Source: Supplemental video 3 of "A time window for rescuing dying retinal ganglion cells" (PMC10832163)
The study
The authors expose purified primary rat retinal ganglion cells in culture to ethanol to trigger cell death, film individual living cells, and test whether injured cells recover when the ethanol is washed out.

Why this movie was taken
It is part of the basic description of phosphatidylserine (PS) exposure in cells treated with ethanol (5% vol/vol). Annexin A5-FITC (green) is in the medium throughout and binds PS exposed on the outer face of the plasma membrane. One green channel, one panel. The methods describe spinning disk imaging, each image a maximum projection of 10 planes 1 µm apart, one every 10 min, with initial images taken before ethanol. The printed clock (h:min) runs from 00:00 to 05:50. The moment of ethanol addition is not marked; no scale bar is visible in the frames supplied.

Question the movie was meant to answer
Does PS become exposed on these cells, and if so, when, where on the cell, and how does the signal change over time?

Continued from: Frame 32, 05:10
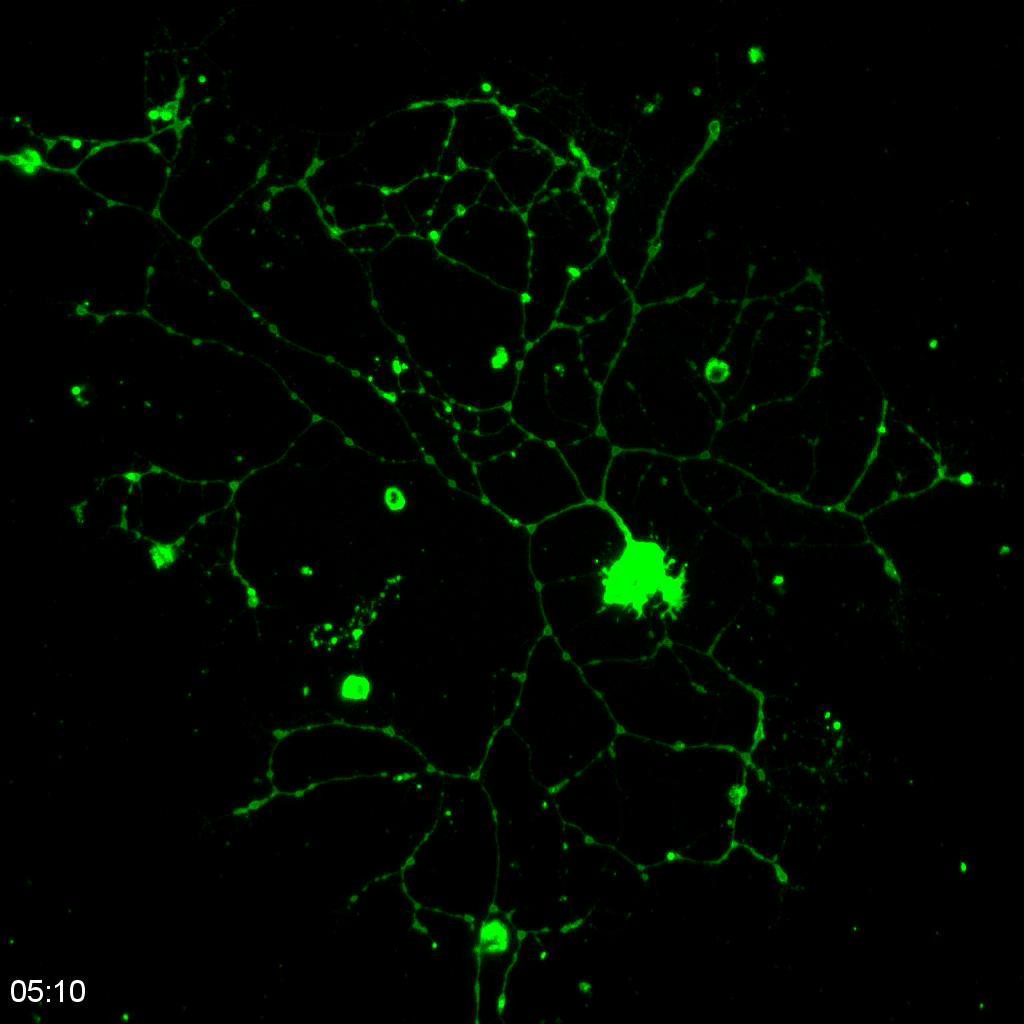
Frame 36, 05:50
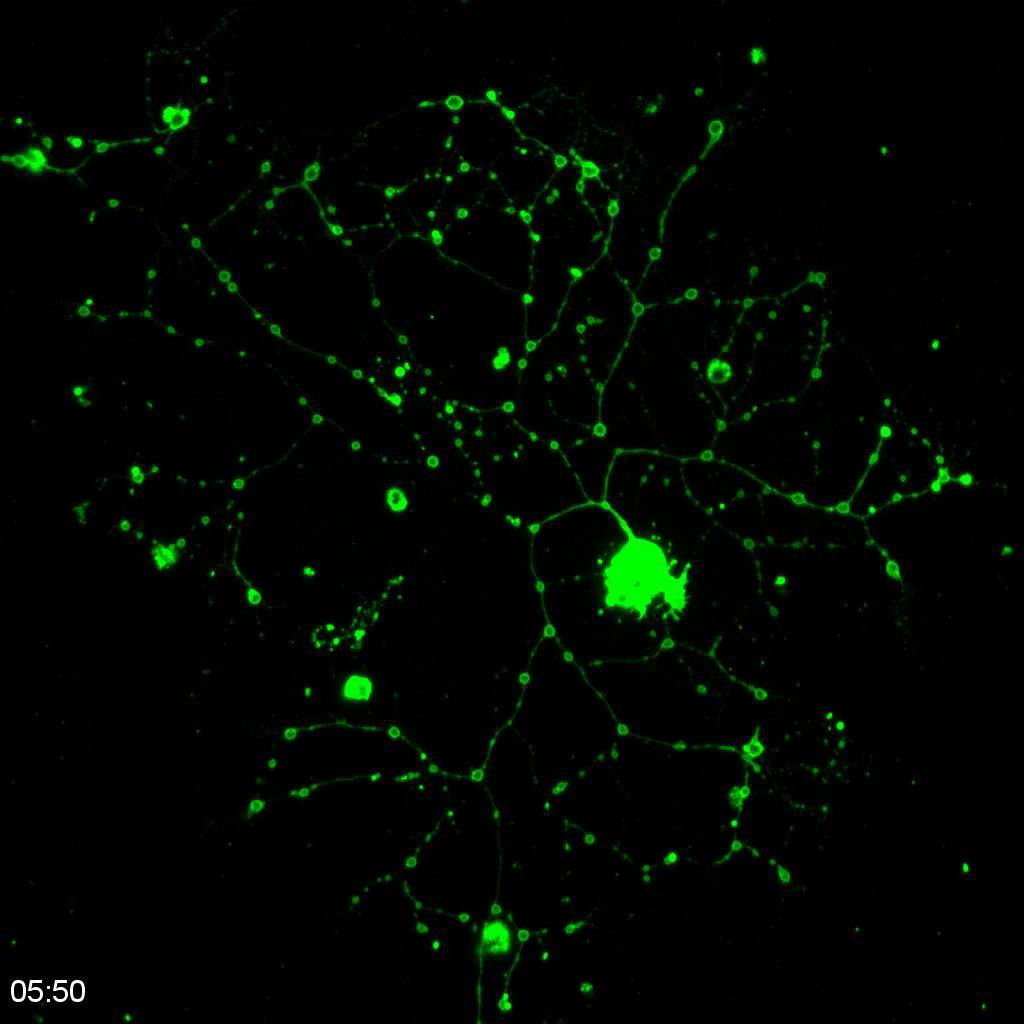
The central neuron's arbor now breaks up, so PS exposure, then swelling, then fragmentation follow in order over about two hours. From 05:20 the swellings round into beads while the shafts between them thin or vanish. Fine branches become rows of separate beads, whereas the stout process and its nearest thick branches stay mostly continuous. Some gaps could be tethers too thin to detect, but one lower-right branch parts by 05:20 and leaves rounded, separated ends, so at least some breaks are real.

Beads that draw in material from their shafts suggest pearling: as microtubules and actin fail, membrane tension pulls a tube into spheres. Many beads keep bright rims and darker centres, so annexin still appears largely confined to their surface.

The soma rounds up beside the stout process, its edge becoming a smooth dome, probably through swelling or lost cortical support. Its saturated signal hides whether its membrane leaks. No PS signal reverses by the end at 05:50.

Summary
Healthy neurons keep phosphatidylserine (PS) mostly on the inner leaflet of the plasma membrane, using flippases in most cells studied. Injury can let scramblases expose it, and external annexin A5 then binds. From 00:00, annexin strongly marks only bodies and a beaded neurite that were probably already dead, while a living neuron's arbor is just traceable around a central cluster. Patches in that cluster brighten from about 03:00, beyond any focus change. At 03:50 the soma outline and distant upper branches appear, and by 04:10 the soma, or two adjoining somata, is bright. Labelling then advances inward from the periphery: the upper arbor reaches half its brightness at about 04:33 and the trunk beside the soma at about 04:59. Much of the network is probably one neuron, although other cells may contribute.

Structural failure follows. Shafts swell by 05:10, and by 05:50 many fine branches are rows of rim-labelled beads while the soma edge rounds into a dome. Calcium entry, energy loss and cytoskeletal breakdown are plausible causes, none of them measured here. The stout process and its first branches outlast the finer ones. One dead body at the field edge is drawn inward between about 03:20 and 04:00, just before neurites beside it light up, so some tension change may come earlier.

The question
Yes: PS becomes accessible to annexin, on soma and neurites alike. The movie answers this partly. Onset is about 03:00 in the somatic patches and 03:50 in soma outline and outer branches, but ethanol addition is unmarked, so the delay after ethanol is unknown, and no untreated cell is shown. The signal covers the arbor by about 05:00 to 05:10 and does not reverse by 05:50; in the soma it saturates, which hides later changes. The key frames are 03:50, 04:40 and 05:50. Rim labelling of beads supports surface binding in neurites, but in the soma annexin entry through a leaky membrane remains possible. This field rests on perhaps one neuron; a companion film (Additional file 3), probably also with ethanol, shows distant neurites labelled by 03:00, the soma by 04:10, then beading.

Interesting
1. PS exposure moves inward along the branches, with the soma as a second early site. Segments of equal final brightness differ by about 15 to 20 minutes between periphery and centre, so late detection of thin shafts is not the whole reason. I am fairly sure of the order and unsure of the cause. In dorsal root ganglion axons, blocking mitochondrial ATP synthesis exposes PS without degeneration, and chelating extracellular calcium does not prevent exposure (PMC6214901), so energy failure deserves a test. Image ATP and calcium together with annexin.

2. Many swellings sit at branch points. This fits membrane tension acting on a weakened cytoskeleton. I am sure of the beads, less of the mechanism. Label microtubules and actin, stabilise microtubules, or change osmolarity.

3. A long quiet period ends in labelling of most of the arbor within about an hour, which suggests a threshold event. I am unsure, because ethanol timing is unknown. Mark addition, vary the dose, add caspase inhibitors or remove scramblases, and include a membrane-impermeant DNA dye to separate exposure from rupture.

